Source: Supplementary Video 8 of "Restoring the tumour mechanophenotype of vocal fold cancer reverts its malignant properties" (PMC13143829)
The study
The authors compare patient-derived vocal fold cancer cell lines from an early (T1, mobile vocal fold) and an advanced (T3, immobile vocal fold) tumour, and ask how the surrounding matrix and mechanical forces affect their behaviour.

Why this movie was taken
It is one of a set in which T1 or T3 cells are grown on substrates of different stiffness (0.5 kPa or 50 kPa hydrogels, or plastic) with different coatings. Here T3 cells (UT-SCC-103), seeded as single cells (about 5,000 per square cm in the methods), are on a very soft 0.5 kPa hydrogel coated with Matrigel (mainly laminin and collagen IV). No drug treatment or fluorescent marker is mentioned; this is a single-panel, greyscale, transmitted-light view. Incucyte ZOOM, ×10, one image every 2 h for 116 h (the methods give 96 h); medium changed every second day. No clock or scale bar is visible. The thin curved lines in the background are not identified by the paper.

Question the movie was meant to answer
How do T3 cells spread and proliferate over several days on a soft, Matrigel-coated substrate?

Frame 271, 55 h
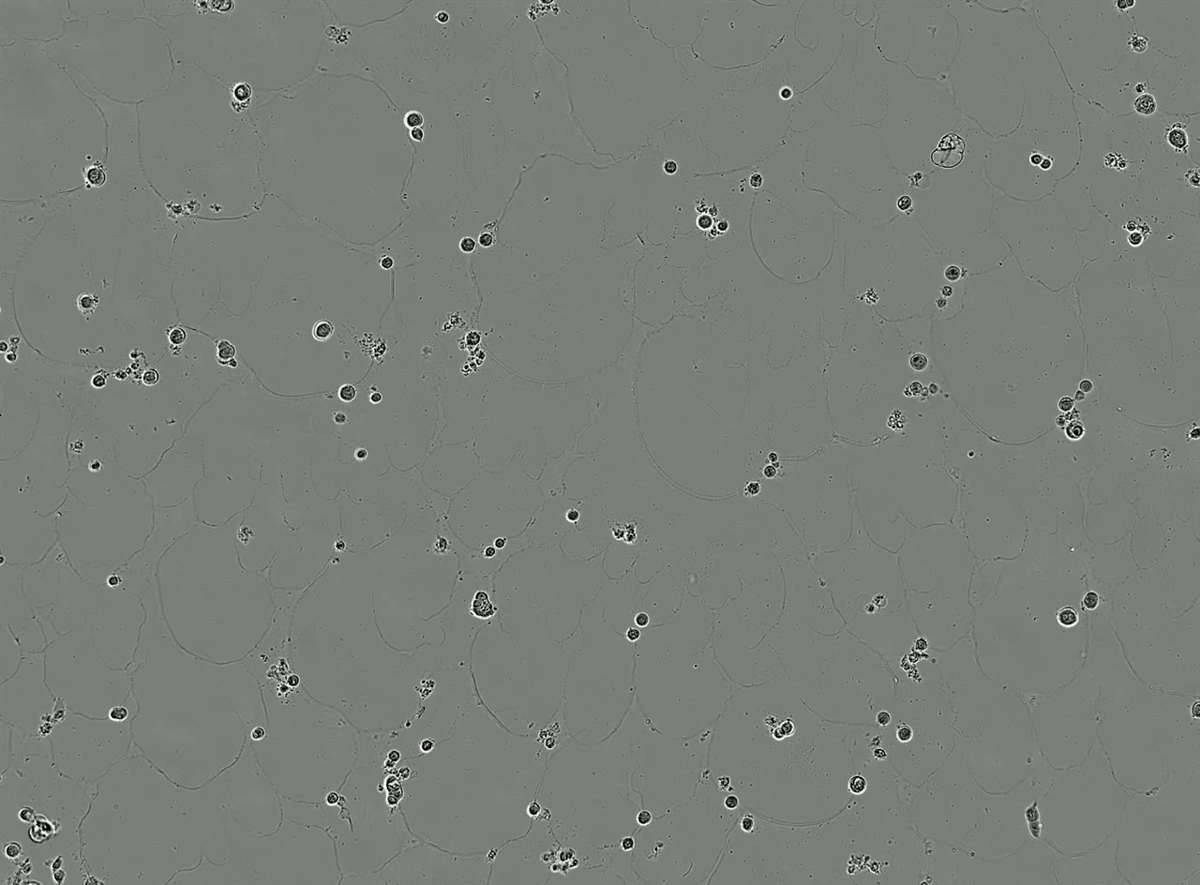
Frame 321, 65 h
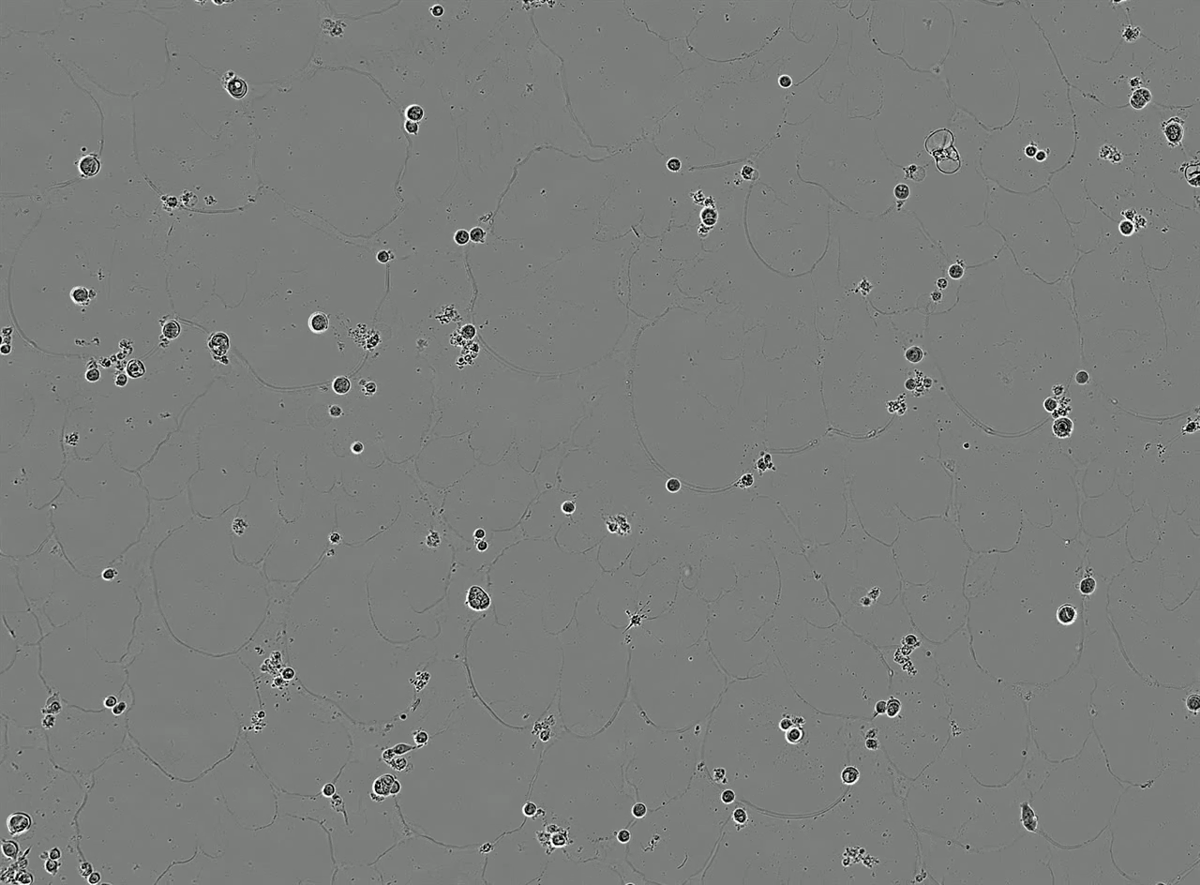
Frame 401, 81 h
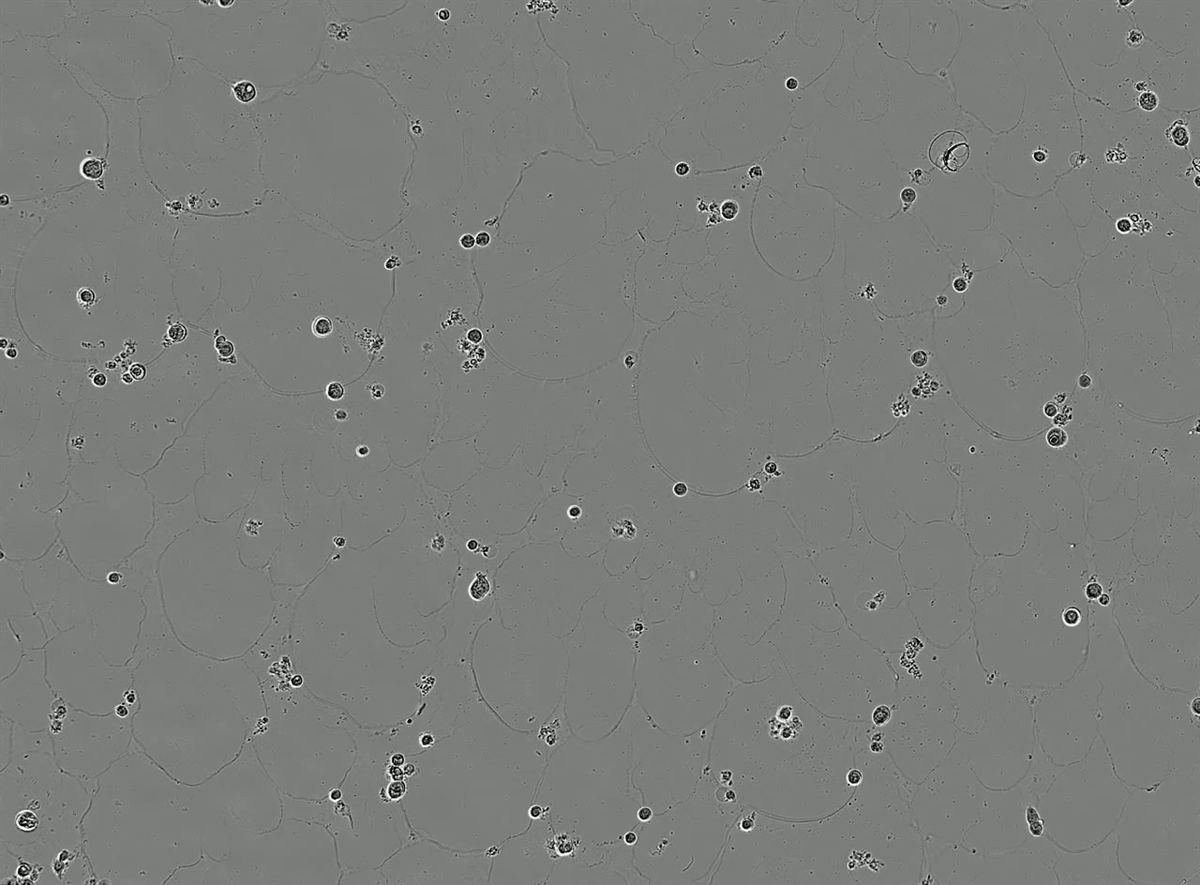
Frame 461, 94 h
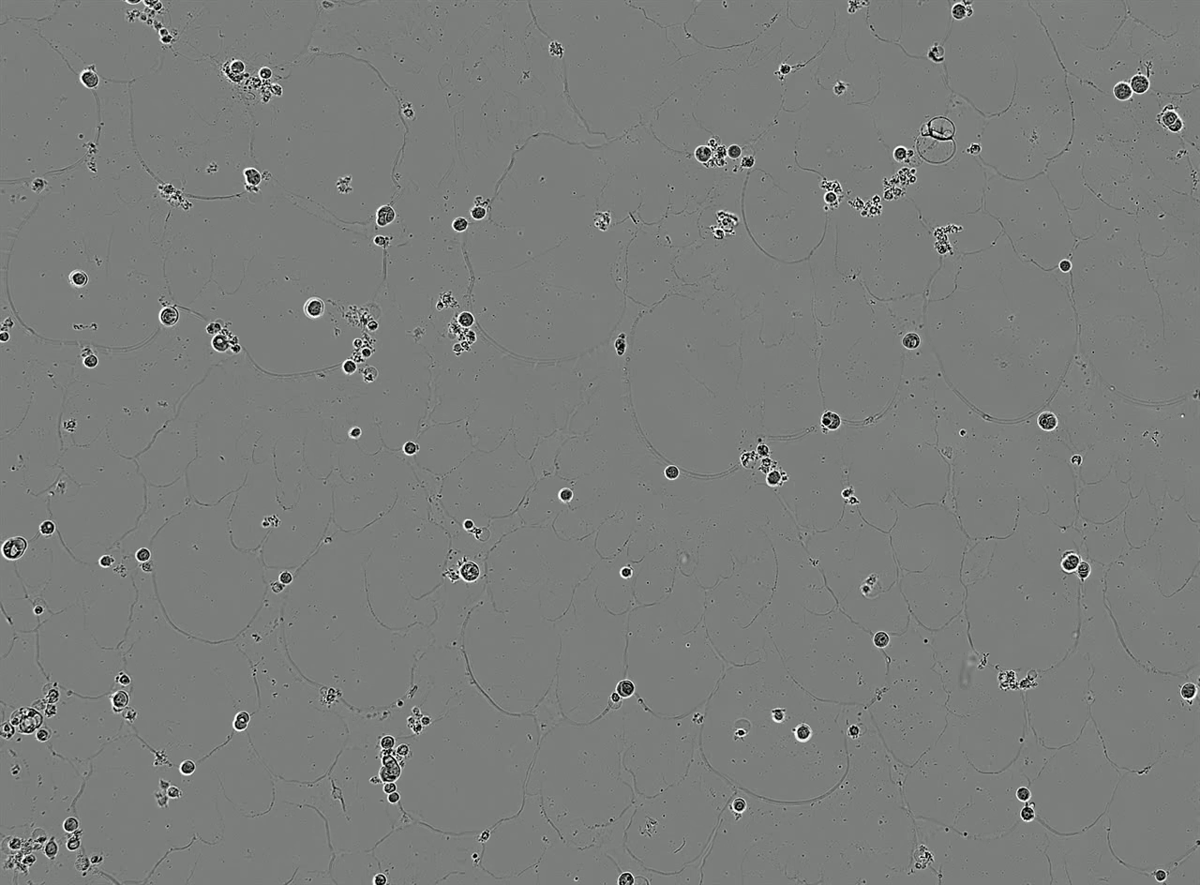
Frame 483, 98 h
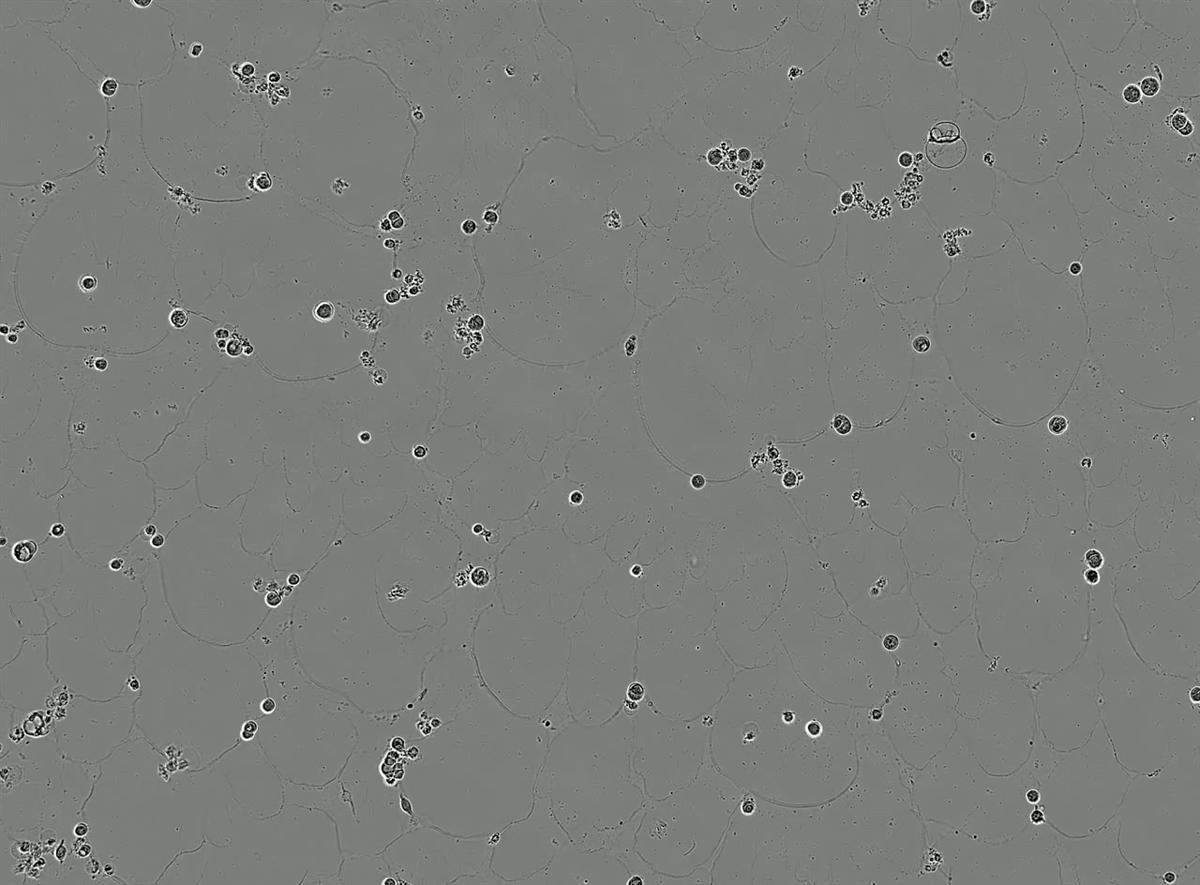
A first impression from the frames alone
The only lasting cell extension is tied to one meeting point of lines. Almost every cell stays round for 116 h, yet this pair forms one dark, low-rimmed elongated body from about 53-55 h to about 90 h. It rounds into two cells, keeps its place through the mass displacement at 94 h, and then one cell becomes triangular with a larger dark area by 116 h. The same site also gave a brief flattening at 22 h. Integrin adhesion needs ligand and mechanical resistance, so I infer that this spot is locally stiffer, folded or richer in laminin and collagen IV. If so, the T3 cells can spread here and are limited by the substrate. The extended form hardly changed length or position for about 35 h, so it looks held in place rather than migrating. This is one site in one field.

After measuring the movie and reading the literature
Cancer cell pair lingers at a gel fold
On a very soft gel where nearly all advanced vocal fold cancer cells stay round, one pair stayed where surface lines meet and one of the two finally spread its arms along them, but most of its "elongated" period was two cells pressed together, and many other cells at such lines stayed round.

The test that matters went against the finding: extended cells are not more tied to lines than round ones. Counting line arms around each object, 4 of 6 pointed bodies at 4 h have two or more, against 60 of 83 other objects and 54% of random points. In T3 on collagen/fibronectin it is 9 of 20 against 32 of 52. At 114 h, 17 of 23 round live cells have two or more arms around them and 10 of 23 have three or more, yet none is armed. This is one site in one field, and stiffness, ligand and adhesion cannot be measured here.

What is seen is still an exception. The movie holds 58 images. One two-cell group stays at a visible meeting of lines from 2 to 114 h. It extends at 4, 14-22, 30 and 44-50 h, and as a pointed body of 33-37 px at 50-56 h. From 58 to 88 h, the supposed lasting extension, dark area is 149-225 px against 164-194 px for the same cells apart at 22-40 h, and length is about two cell diameters. This is best read as two packed cells, with at most modest flattening. They part at 90 h. By 92 h 66% of bodies have shifted or gone, while the pair moves under 1.5 px. Only then does one cell truly spread, its dark area rising from 106 to 229 px by 114 h with arms along the lines.

The lines are most likely creases of the soft gel. They occur in all four 0.5 kPa movies, under both coatings and with both cell lines, and are nearly absent on 50 kPa. That argues against Matrigel strands. Cells of all shapes are modestly commoner near lines here (72% against 54%), though a cruder map showed little or none, and less than chance in T1 on collagen/fibronectin. Nearby lines do not visibly move as the cell spreads.

So 'T3 cells can spread here' holds for one cell. That the junction anchored it is plausible, about even odds; that it caused the spreading, or is stiffer or laminin-rich, is unsupported.

The paper reports poor spreading and growth on 0.5 kPa and shows round T3 clumps on Matrigel; its lines go unmentioned in what I read. Crease preference and elongation along creases are published for stem cells, without a gain in area. What remains is an anecdote and a caution that these soft wells are not flat.

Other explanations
1. Two-cell compaction without spreading. FOR: area and length at 58-88 h match two separate cells. AGAINST: pointed single-cell forms at 44-50 h, the triangle at 110-114 h. For the middle period 0.8; for everything 0.1.

2. An unusually adhesive or healthy pair, site incidental. FOR: it extends repeatedly from 4 h, while at least 10 of 23 round cells sit at comparable line meetings and stay round. AGAINST: arms match the lines. 0.5; cannot be separated from anchorage with n=1.

3. Locally stiffer, folded or ligand-rich junction. FOR: only this cell is clearly armed at the end. AGAINST: pointed cells are no more line-associated than others; nearby line patches shift only about 1 px or less, so no traction is seen. 0.1 for stiffness or ligand.

4. Lines are Matrigel strands. AGAINST: same lines under collagen/fibronectin. 0.07.

5. Fresh medium near 92 h triggers the triangle. FOR: it follows the displacement, which is probably a medium change (inferred). AGAINST: no other single cell seen doing so; earlier extensions. 0.1 as sole cause.

6. Debris or drift. AGAINST: repeated shape change after registration. Under 0.05. The spindly object at (342,812) is static debris.

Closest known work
PMC9788018 (opened by passages): human mesenchymal stem cells on creased polyacrylamide gels favour creases, migrate along them and are more elongated and aligned there; cell area is NOT increased on creases, while softer gel lowers area. Same: association with creases, arms along them. Differs: deliberate creases, MSCs, 48 h. What is left as new is one carcinoma cell whose dark area roughly doubled at an unplanned crease junction, an anecdote. PMC5799209 and PMC10336752 (not opened, abstracts): crease mechanics, no cells. An older report on creasing of soft polyacrylamide culture substrates (Saha et al., about 2010) is recalled only and was not found by search.

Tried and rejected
The claim, kept in my first draft, that extended cells in this movie lie specifically on lines (6 of 6 by eye): dropped, because the arm count gives 4/6 against 60/83 for other objects. Both line maps are imperfect: the first has gaps, including at this junction, and is poor in V7 and V1; the second has spurious branches, so random points already score 54-60%, and it undercounts the site. Even so, its enrichment of all cells over random (72% against 54%) is modest, and several object crops hold groups or debris. Pointed and round live cells were picked by eye, unblinded; no P value is given. The elongation detector mostly finds doublets and was used only for duration. Traction: patches with moving objects discarded.

